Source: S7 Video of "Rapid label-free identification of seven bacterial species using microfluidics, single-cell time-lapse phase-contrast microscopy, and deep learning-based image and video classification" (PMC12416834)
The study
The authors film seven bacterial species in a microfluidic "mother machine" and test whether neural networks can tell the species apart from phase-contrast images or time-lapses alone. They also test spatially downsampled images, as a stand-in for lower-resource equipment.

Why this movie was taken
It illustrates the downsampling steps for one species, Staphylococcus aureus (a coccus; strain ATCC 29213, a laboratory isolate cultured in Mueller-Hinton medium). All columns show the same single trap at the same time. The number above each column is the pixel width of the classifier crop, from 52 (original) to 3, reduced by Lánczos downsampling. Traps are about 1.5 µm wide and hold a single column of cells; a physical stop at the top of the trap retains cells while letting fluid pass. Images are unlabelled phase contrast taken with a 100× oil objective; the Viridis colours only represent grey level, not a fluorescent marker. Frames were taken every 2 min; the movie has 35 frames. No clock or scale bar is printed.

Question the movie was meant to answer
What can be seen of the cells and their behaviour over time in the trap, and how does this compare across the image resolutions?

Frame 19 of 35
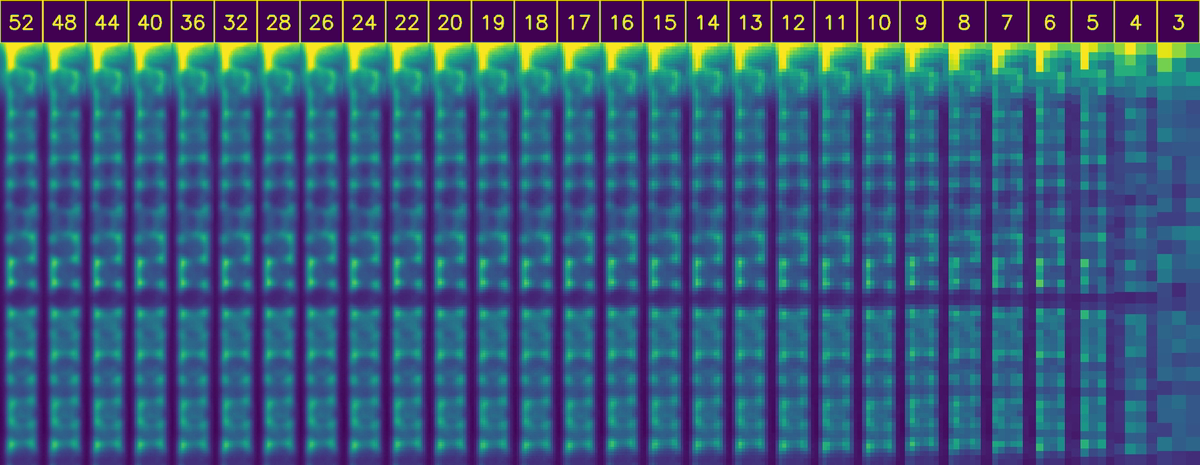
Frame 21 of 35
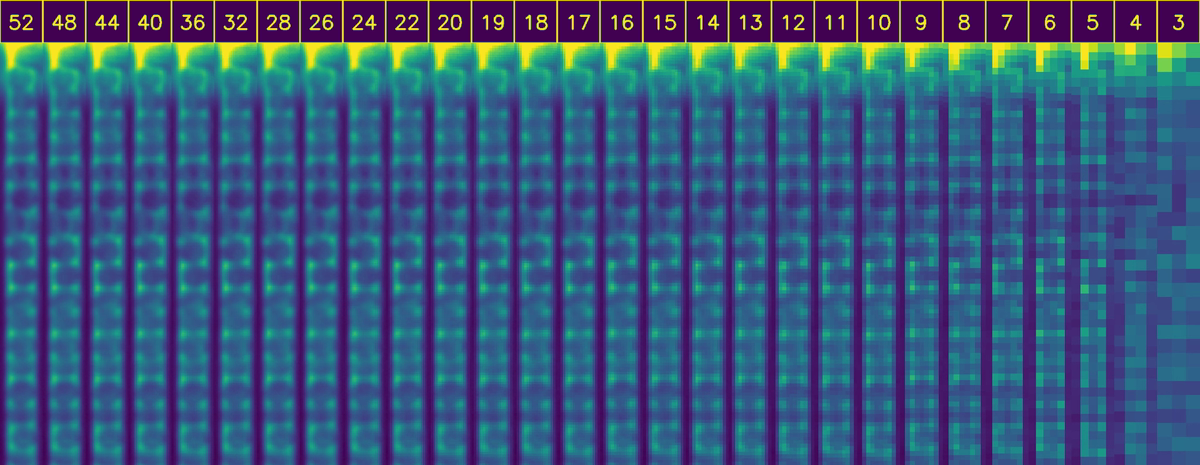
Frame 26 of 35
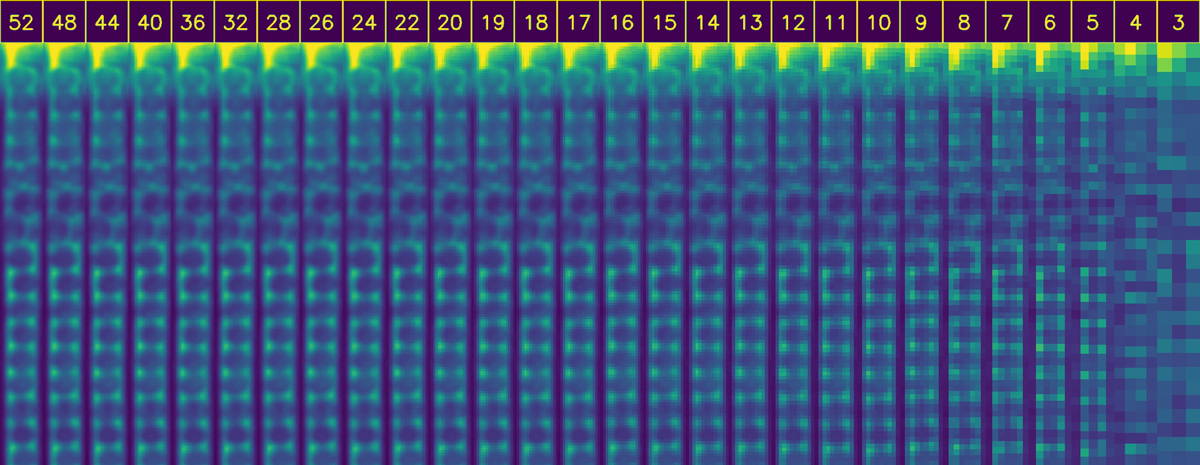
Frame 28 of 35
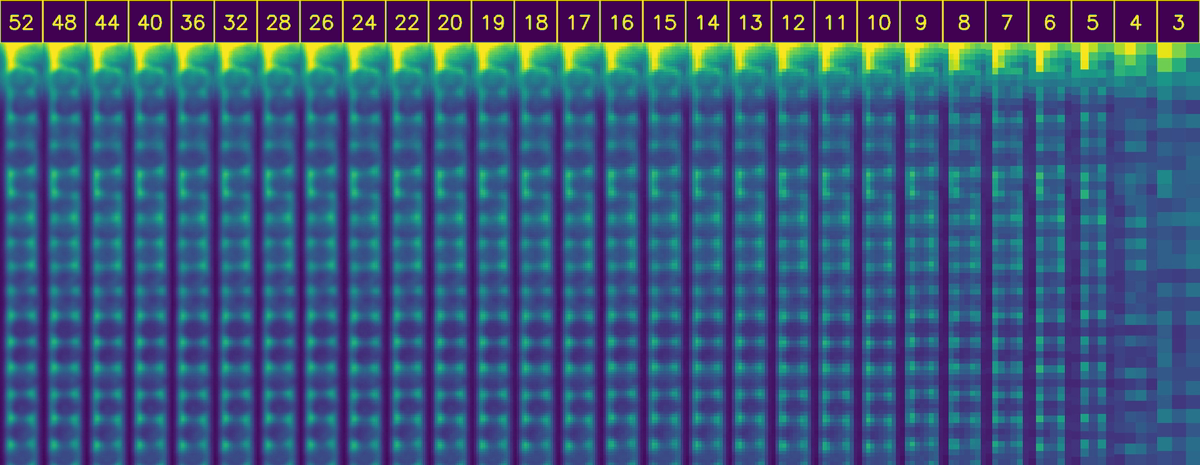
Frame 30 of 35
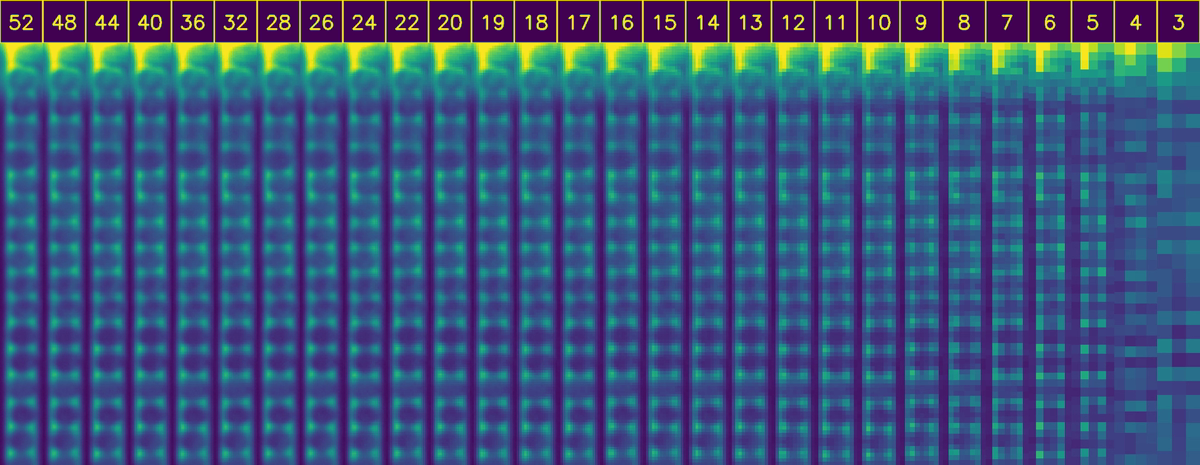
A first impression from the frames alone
A jammed, sideways packing snaps into six single-file units in one 2-minute step. From about frames 22-27 this stretch shows arcs and Y-shaped junctions around a round dark coccus instead of straight contacts, which suggests cells lying side by side or staggered. At frame 28 it becomes a regular ladder and pushes the open half about 2.5 µm. A nearby zigzag pair seems to straighten in the same step. The single file is longer, so unfolding must overcome wall friction. Either stored growth stress passed a threshold, one split triggered its neighbours, or cells beyond the visible area left the trap and suddenly lowered resistance. The last option needs no division at that moment. If general, trapped cocci may lengthen their file in avalanches rather than cell by cell.

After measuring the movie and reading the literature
Three jammed cocci become six in one step
In one narrow trap, three neighbouring staphylococci whose contacts had become crooked turned into six cells in single file within one two-minute interval, pushing the cells on the open side almost three cell lengths along.

What is missing comes first: no membrane label, z-stack, fast imaging, trap mouth or second S. aureus trap is available, so the cause of the step is untested. This is one event in one trap.

Staphylococcus aureus here does not lengthen its file smoothly. In 23 of 31 intervals the lower cells creep by 7 px or less; in 8 they jump 10 px or more, typically when a dark coccus is replaced by two paler cells. The E. faecalis movie, measured the same way, moves 4-11 px in 29 of 29 intervals before a still ending. Steps are therefore not a product of the pipeline, and fit the known rapid rupture of the S. aureus division wall.

The reported event is the largest well-matched step. Between frames 27 and 28 the cells below the crowded stretch move +70 px, about 2.8 um by the Fig 2 scale, while the stop end moves 2-4 px. Left-right asymmetry below the altered pair correlates 0.85-0.93 at +70 and near zero at the competing +19. Spacing below is unchanged, 102 to 103 px, so no time seems to be missing. Three units covering 85 px become six covering 143 px, and the zigzag pair straightens too. The observation stands.

The interpretation is only partly supported. Each unit gains about 19 px, the size of one ordinary separation (12-22 px, four isolated steps), so the jump looks like three common steps in one interval. Chance coincidence is not excluded: roughly 0.16 for some interval with three or more, before allowing for adjacency.

Some evidence points beyond coincidence. Units 2-3 changed abruptly at frame 17 and unit 1 at frame 24, while neighbours stayed at 0.97 or above and gaps grew by only 1-2 px. Oblique contacts, arcs and Y shapes followed. Daughters may have separated across or out of the image plane, which S. aureus division geometry allows, and lain sideways until the snap. This is inferred; a tilted septum in an undivided cell would look similar. Against it being usual, 0 of 6 other pictured steps show such shapes beforehand, and mirror asymmetry did not set the jam apart.

A friction threshold is unproven, since the file kept creeping. Loss of cells at the mouth cannot be seen.

The paper does not describe the event and treats jumps as poor data quality. The nearest opened paper, PMC4999543, reports rapid S. aureus separation and joint snapping in Streptomyces spore chains. What is left as new is one case of crooked packing followed by joint straightening in trapped S. aureus; the search was short.

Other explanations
A. Three independent divisions that merely coincide (about 30%). With about 11 unit events in 31 intervals, the Poisson chance of some interval with three or more is about 0.16 (post hoc, event count by eye). Adjacency makes it rarer; similar cell age makes it likelier. Not excluded.
B. Friction threshold or avalanche from stored growth stress (about 12%). For: contacts grow more crooked until all straighten together. Against: no force measure, and the cells below kept creeping 1-7 px per frame in the quiet intervals, so the file was not locked.
C. Release by cells leaving the open end (about 6%). The visible part is about one third of the 1500-px trap, so untested. Spacing below did not relax (102 to 103 px), mildly against.
D. Cells inserted or rearranged by flow (about 5%). Cells did arrive at 3>4. Against: cells above and below keep identity, so newcomers would have to enter between them.
E. Artefact: splice, registration jump, skipped time or ladder aliasing (about 2%). Against: fixed stop end, unchanged spacing, asymmetry profile.

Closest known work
Nearest: PMC4999543 (opened, passages). S. aureus daughters separate in milliseconds by mechanical rupture and stay hinged; confinement raises straight rather than hinged separation in M. smegmatis; in Streptomyces spore chains several parts snap 'simultaneously or in rapid succession', possibly from tension. Same: fast separation and neighbouring units going together. Left as new: one case in trapped S. aureus, with crooked contacts beforehand.
PMC7427965 (opened, passages): popping under 2 ms, hinges, each plane perpendicular to the last but otherwise at any orientation; explains daughters lying across the trap or out of plane. Differs: no confinement, no collective step.
PMC13170230 (opened, passages): S. aureus chains in tapered 1.5-0.3 um channels, Z-rings at all orientations, all can divide. Differs: no collective unfolding in the passages read.
PMC9584937 (opened, keyword passages): dataset source; nothing on this in the passages read.
PMC4557339 and PMC10336375 (not opened, abstracts only): S. aureus cell-cycle shape change; buckling of a line of hard spheres.

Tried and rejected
A -98 px match of the left-bright L cell (file moving toward the stop) fails: NCC 0.06 to -0.41. A smooth-path dynamic-programming warp gave about +19 for 27>28, with NCC up to 0.95 at one block; its penalty discourages jumps, and the unconstrained match and asymmetry profile overturn it. The +84 at 32>33 is aliasing; intact cells below give +29/+30 at NCC 0.96-0.99. Integrated darkness as a mass measure was dropped: it rose 1768 to 2759 and fell to 1826 at the snap, so it is not conserved. Mirror asymmetry of the jam band (14-18 before, 14.8 after; another stretch reached 22) was uninformative.

